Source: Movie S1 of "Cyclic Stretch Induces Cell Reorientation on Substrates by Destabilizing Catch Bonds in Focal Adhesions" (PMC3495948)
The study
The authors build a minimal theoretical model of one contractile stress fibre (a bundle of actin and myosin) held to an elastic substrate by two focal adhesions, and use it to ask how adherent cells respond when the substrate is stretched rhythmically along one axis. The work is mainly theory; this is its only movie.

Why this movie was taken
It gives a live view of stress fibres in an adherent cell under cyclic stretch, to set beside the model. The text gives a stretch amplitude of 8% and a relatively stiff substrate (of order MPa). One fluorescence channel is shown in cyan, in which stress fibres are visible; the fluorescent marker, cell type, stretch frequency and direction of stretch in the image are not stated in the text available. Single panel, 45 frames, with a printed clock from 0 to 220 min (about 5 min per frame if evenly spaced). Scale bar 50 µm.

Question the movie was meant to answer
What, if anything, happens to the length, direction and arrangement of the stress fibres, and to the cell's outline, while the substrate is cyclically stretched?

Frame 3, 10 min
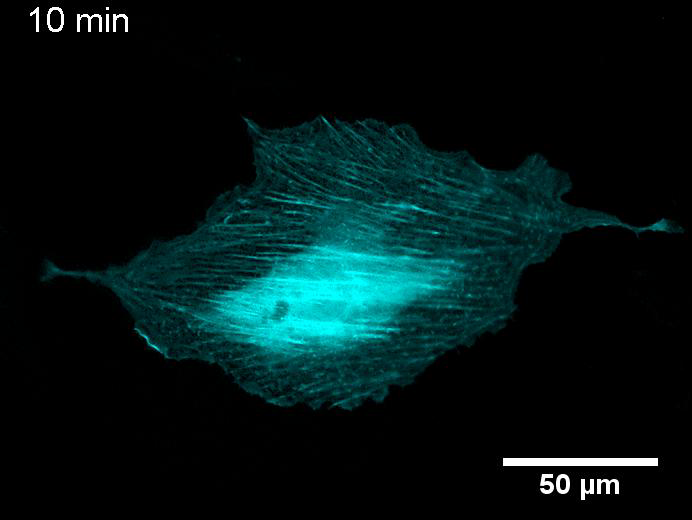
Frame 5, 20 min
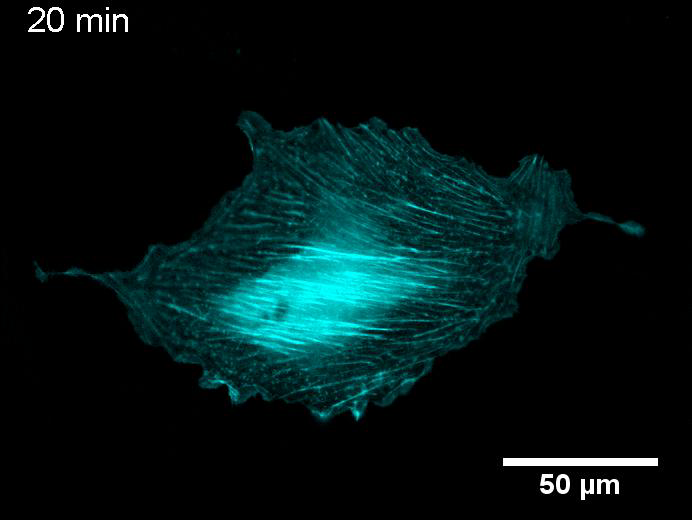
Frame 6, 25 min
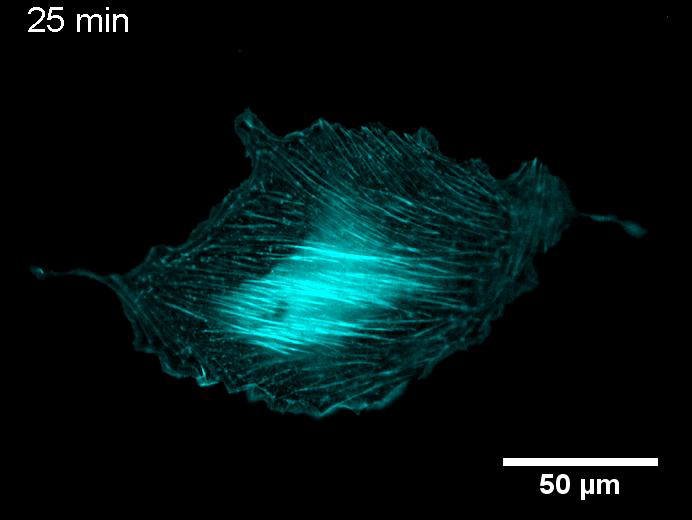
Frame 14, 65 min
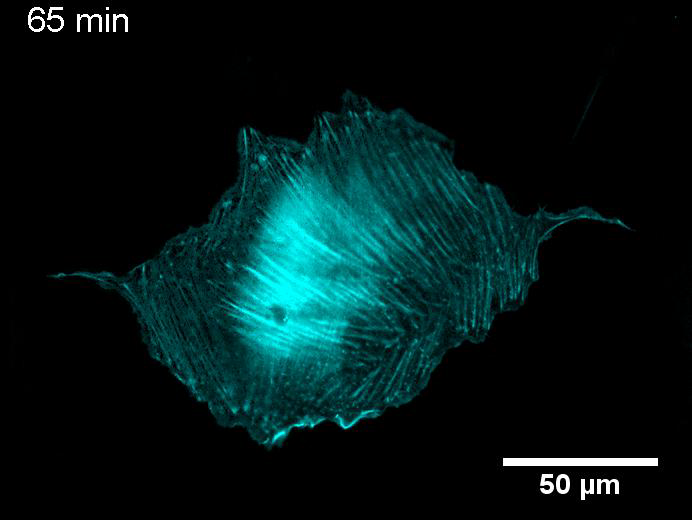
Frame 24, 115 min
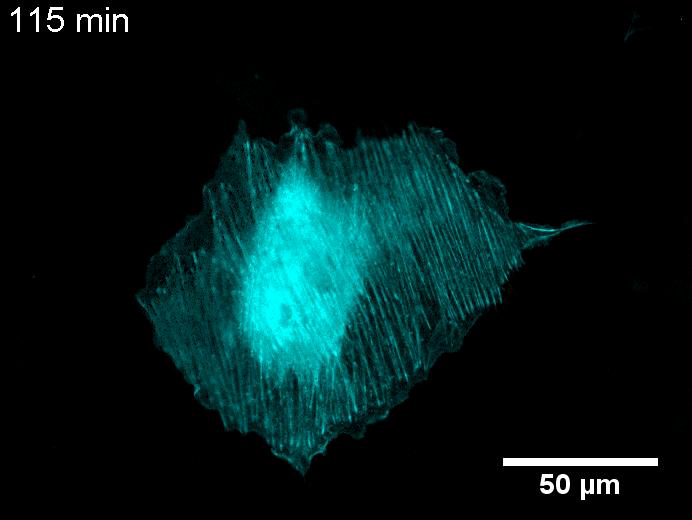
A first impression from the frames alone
The stress-fibre chevron resembles a +1/2 orientational defect that travels inward and disappears as the array becomes uniform. Seen: at about 50-65 min, fibres are near lengthwise in the centre, lean oppositely on the two flanks and are near perpendicular at the base of the longer process. Followed around the meeting point, fibre direction turns by half a revolution, the pattern of a comet-shaped +1/2 nematic defect with its head toward the longer process. The apex then shifts back toward the cell body (by eye, of order 20 µm between frames 12 and 19), survives as a small sparse patch of curved fibres at 85-90 min, and is gone by 100-105 min. Established: in active nematic theory, contractile stress drives a +1/2 defect toward its tail, which is the direction seen here. Inference: the cell may resolve competing orientations by moving one defect out through its margin, so the array behaves as a coupled field. A single-fibre model with two adhesions cannot contain this. A simple advance of the perpendicular domain is the main alternative.

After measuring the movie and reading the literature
Fibre chevron slides inward as stress fibres turn
In one rhythmically stretched cell, the tip of a V-shaped fault in the actin-bundle pattern moves about 60 µm inward and vanishes beside an opposite fault, and patches of fibres each turning by the shorter way, edge first, reproduce most but not all of this.

This rests on one cell, with no unstretched control and no inhibitor, so the cause cannot be tested directly. One result also counts against my reading: a coherent patch of fibres at the place where the two defects meet turned the longer way round.

When this cell is stretched rhythmically, its stress fibres swing from lengthwise (177 degrees) to near-perpendicular (104 degrees by frame 24), with order dipping to 0.41 midway before passing 0.9. Most of the cell turns in one sense; the lower-right flank and the base of the right process turn in the other. Where they meet, a chevron forms.

The first reader's description holds. The fibre direction turns by half a revolution around the apex in 9 of 9 frames (9-17), on loops of three sizes, with the comet head toward the right process. The apex travels 61 µm net, 26 µm of it after frame 12. It does not leave through the cell edge. A -1/2 defect lies under the bright perinuclear region; the two close from 49 to 14 µm, and neither is found in frames 18-20 at 9 of 9 settings. The -1/2 is clear by eye only late, and perinuclear fibres may lie in another layer. A fainter pair at the left end also converges.

The proposed cause is weaker. Tailward motion is what contractile active-nematic theory expects, but also what follows if fibres turn locally the shorter way, starting near the edge. The unfavourable line is already drawn in frames 7-8, and the defect follows it to within about 4 µm. Rates fitted elsewhere in the cell predict the defect to within 4-7 µm at frames 14-16. Fibres turn about twice as fast 5-15 µm from the edge as deeper in, and texture hardly moves while the defect passes. Adding simple coupling worsened the best fits. Yet 11% of pixels broke the shorter-way rule, mostly in that one patch, and a uniform rate lags by 15-20 µm midway. Uncoupled turning therefore explains most of the motion, while its last stretch leaves room for coupling or fibre recruitment. Active stress is untested.

The paper uses the movie only to show rotation and fusion; its figures are schematic or computed. Strings binding half-integer defects under an aligning field are published for endothelial layers. The same geometry inside one cell is a modest new case. A decisive test would compare several cells, with and without myosin inhibition, against the uncoupled prediction from each cell's early map.

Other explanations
1. Coupling between neighbouring fibres, or recruitment of fibres to a neighbouring aligned domain (about 20%, likely as an added effect). For: the 5,710 px patch at the meeting site that turned the longer way; fibres are cross-linked; the defect runs ahead of the uniform model midway. Against: at the best-fitting rates, each coupling strength tried (2-20 px2 per frame with edge-fast rates, 2-200 with uniform rates) fitted worse than none (0.080 to 0.084-0.096). At one non-optimal fast-rate setting coupling helped slightly (0.102 to 0.100). One simple coupling form only.
2. Active contractile self-propulsion as main cause (about 5%). For: broadly tailward motion. Against: passive wall shortening gives the same direction; early path about 45 degrees off axis; no matching material flow. No myosin perturbation exists here, so activity itself is untested.
3. Exit through the cell margin, as the reader proposed (under 10%). Against: the +1/2 is last seen inside the cell, 14 µm from a -1/2.
4. Layer or projection artefact for the -1/2 (about 20%; it concerns annihilation only, so it can hold with any of the above). It sits at the rim of the bright perinuclear zone. A closely similar study projected z-stacks; whether this movie was made so is not stated.

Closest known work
Nearest opened: PMC12518141 (Ruider 2025, passages). In endothelial layers under shear flow, walls of unfavourable orientation ('strings') join +1/2 and -1/2 defects, confine their motion and lead to annihilation. Same geometry; differs in scale (many cells), field (flow) and use of activity and elasticity. Left as new: the same geometry among stress fibres inside one cell under cyclic stretch, in 1 cell.
PMC3151273 (passages): Lifeact fibroblasts, 8% stretch at 4 per s, frames every 5 min; rotation of apparently intact fibres, fusion, mean reaching about 67 degrees in 90 min. Probably the same kind of set-up (inference); no defect analysis in the passages read.
PMC7596055 (passages): fibre subtypes respond at different speeds, dorsal fibres and arcs early, perinuclear cap slowly; fits slower central turning here.
PMC3810461 (word search): no match for nematic, defect, chevron, periphery or rotat.
Not opened, abstract openings only: PMC3241701, PMC9802216, PMC3675090, PMC2656616 (reorientation under cyclic strain); PMC8791053, PMC9929493 (+1/2 self-propulsion theory).

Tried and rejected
Exit through the margin: a -1/2 partner converges with the defect instead. Tailward motion as evidence for active stress: non-diagnostic, an uncoupled rule gives a similar path. Simple elastic coupling, including weak values: worse at the best-fitting rates, yet the strict local rule also fails in one patch, so neither is complete. Defect carried by actin flow: not supported by window matching, whose correlations are only about 0.3-0.8. Drift, saturation, repeated frames: no sign. Target angle 95 or 112 degrees in place of 104: error 0.084 or 0.091 against 0.080. A check printed no output and was rerun on a coarser grid. Could not be run: more cells, unstretched control, myosin or alpha-actinin inhibition.

